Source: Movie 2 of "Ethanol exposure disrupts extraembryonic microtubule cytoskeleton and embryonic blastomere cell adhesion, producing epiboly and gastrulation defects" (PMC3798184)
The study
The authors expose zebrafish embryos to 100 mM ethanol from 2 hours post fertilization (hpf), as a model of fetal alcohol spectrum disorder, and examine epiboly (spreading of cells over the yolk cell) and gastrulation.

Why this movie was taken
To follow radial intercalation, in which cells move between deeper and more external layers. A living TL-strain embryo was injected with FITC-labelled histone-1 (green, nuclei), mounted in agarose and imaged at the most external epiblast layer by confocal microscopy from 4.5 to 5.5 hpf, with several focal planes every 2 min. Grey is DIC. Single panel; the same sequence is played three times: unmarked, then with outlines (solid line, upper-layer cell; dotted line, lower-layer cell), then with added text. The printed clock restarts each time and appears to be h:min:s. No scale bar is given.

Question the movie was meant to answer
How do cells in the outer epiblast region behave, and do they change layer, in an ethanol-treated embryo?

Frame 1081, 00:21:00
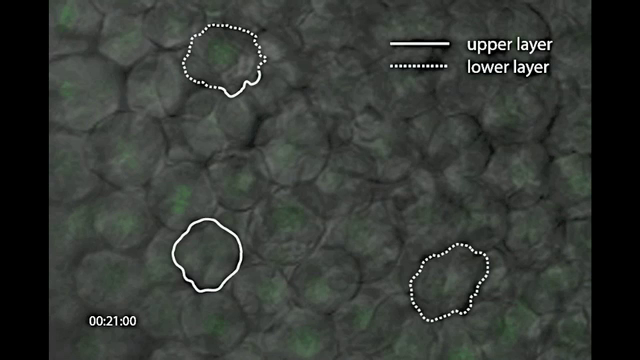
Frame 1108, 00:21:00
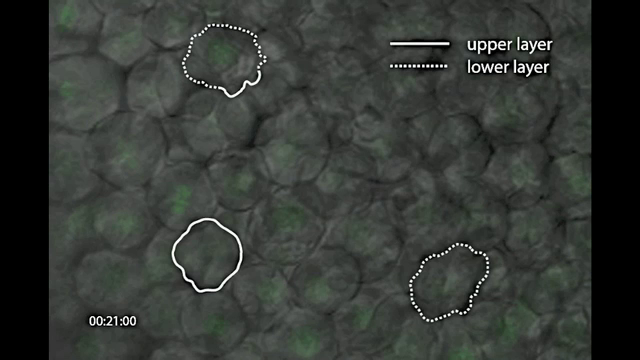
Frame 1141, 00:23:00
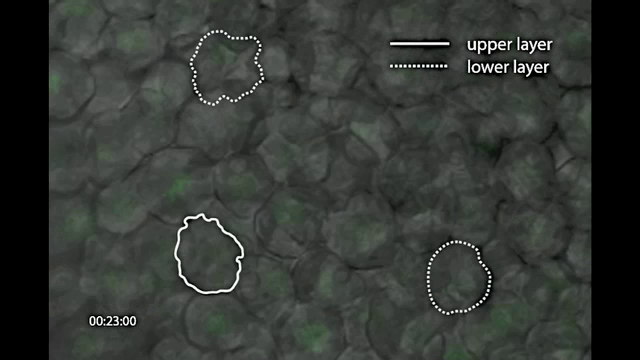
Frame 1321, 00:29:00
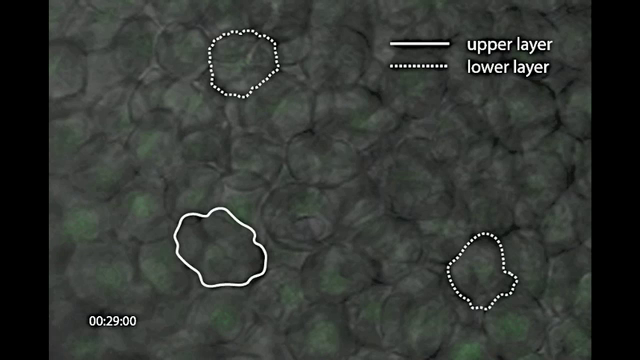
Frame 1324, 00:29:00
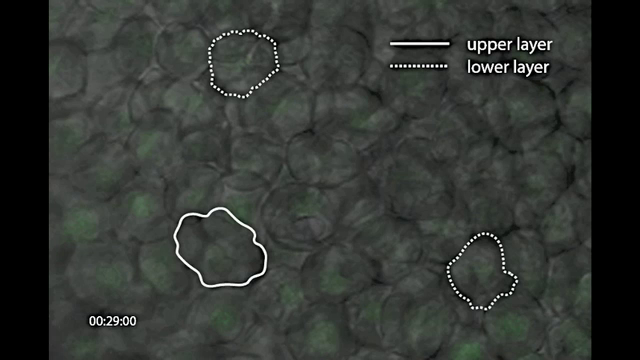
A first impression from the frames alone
The persistently upper cell alternates between wide and narrow profiles at successive time points. Seen: the third cell is wide at 00:22, narrower and tall at 00:23, wide with a tip at 00:24, tall and bean-shaped at 00:25, wide and flat at 00:26, narrow at 00:27 and wide at 00:29. By eye on the sheets, its width switches between roughly 75-80 and 60 pixels. Inference: the cell may have a shape oscillation that this sampling aliases, such as pulsed contraction or a bleb travelling round the margin. Rotating blebs (circus movements) are known in fish and amphibian blastomeres. Alternating choice of displayed plane or hand-drawing variation could produce the same pattern. The notes recorded reshaping but no alternation.

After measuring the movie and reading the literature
Drawn cell outline's wide-narrow run fits chance
One hand-drawn cell outline in an ethanol-treated zebrafish embryo does switch between wide and narrow for several time points, but shuffled widths do so just as often, and cell edges cut through the outline, so it is no evidence of a shape rhythm.

What could not be tested comes first: this file has one displayed plane every 2 min, no membrane marker and one ethanol embryo, so a fast shape cycle and the cause of each outline change stay open. What can be tested is whether the drawn outline alternates more than chance allows. It does not.

Early deep cells of the zebrafish blastoderm bleb, extend lamellipodia and slip between layers, so a pulsing cell is plausible. The reader saw the lowest solid outline switch between wide and narrow. As a drawing this is correct for t22-27 (88, 70, 85, 72, 88, 70 px). The omitted t28 (69 px) ends the alternation.

Over the 29 measurable images the longest alternating run is six, and 65% of shuffled series do as well. Lag-1 autocorrelation is -0.15 (p 0.27). The last ten points look stronger (-0.48), but allowing for choice of window p is 0.31. Parity and spectrum show nothing.

The outline is also a doubtful stand-in for one cell. Dark DIC edges cross its interior in the unmarked pass. Interior edges exceed twice the outline's own edge in 15 of 29 images, against 3 of 53 for four control outlines and 3 of 16 for two other ethanol outlines. At t24-25 the image changes least of 27 measured pairs, yet the drawn left border moves 11 px and drops a neighbour.

Other results go against a pure drawing explanation. The line follows dark edges better than displaced copies. Optical flow agrees in sign with 5 of 7 large late steps, and in size with two, although flow is unreliable at this spacing. The border that moves is the right one at t22, t24 and mainly t29, but the left at t26, so one neighbour is not repeatedly included. Watershed counts did not separate this outline from controls. Real irregular shape change probably contributes; I did not measure its share.

An alternating display plane is unlikely: focus is steady and neighbouring images resemble each other more than images two apart.

The four control outlines are steadier (width CV 0.01-0.06 against 0.12). This agrees with the authors' statement that ethanol-treated cells extend in all directions, but it is one embryo each, hand drawn. No rhythm is reported in the paper. Blebs in zebrafish blastomeres last 40-70 s (PMC4518317), below this sampling.

Conclusion, for this one outline: a run expected by chance in irregular, hand-drawn widths. Seen: widths, order tests, interior edges. Inferred: the mixture of overlap, drawing and real shape change.

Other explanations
(1) Real irregular protrusive shape change alone (about 12%). For: 5 of 7 flow signs agree; the paper describes extension in all directions. Against: strong internal edges and the t24-25 case; flow is unreliable here (r with drawn change 0.35; -0.19 to 0.70 in control).
(2) Periodic contraction or rotating bleb, aliased (about 3%). For: blebs in zebrafish blastomeres form and retract within 40-70 s (PMC4518317), so 2 min sampling would alias them; the border that moves changes side, which a travelling bleb could also give. Against: no excess alternation and no spectral peak. A fast rhythm cannot be tested in this file.
(3) Alternating display plane (under 2%). Against: focus flat at 10.2-11.1 after t0, whole-field lag-1 correlation 0.57-0.67 vs lag-2 0.49-0.60, shifts under 1 px. Vertical movement of single cells through the plane is not excluded.

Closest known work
Nearest: PMC3798184 (opened), the same movie, describes irregular protrusion in all directions; nothing new remains once the rhythm is dropped.
PMC4518317 (opened at bleb passages): zebrafish blastomeres at epiboly onset; blebs initiate by 10 s, expand to 30 s, retract 40-70 s; no whole-cell width rhythm.
PMC5010735 (opened at passages): zebrafish mesendoderm progenitors alternate actin-rich runs and bleb-rich tumbles; other cells, no width rhythm.
PMC3744077 (opened at keyword passages): title states non-directional deep-cell intercalation; keyword hit only in references.
PMC3252354 (blebbing in epiboly): tried, not in the open collection.

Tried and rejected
Alternating plane and drift (pass 1-2 shift at most 0.25 px); parity and spectrum; window-adjusted late-run test. My earlier reading that each wide profile takes in the left neighbour was narrowed: border positions support it only at t24-25 and t26. Watershed subregion counts did not separate this outline (2.69) from controls (2.29-3.25), a check. Other ethanol outlines do not differ from control in interior edges (p 0.67 to 0.85), so the edge result concerns this outline only. Dotted outlines were measured only where closed.

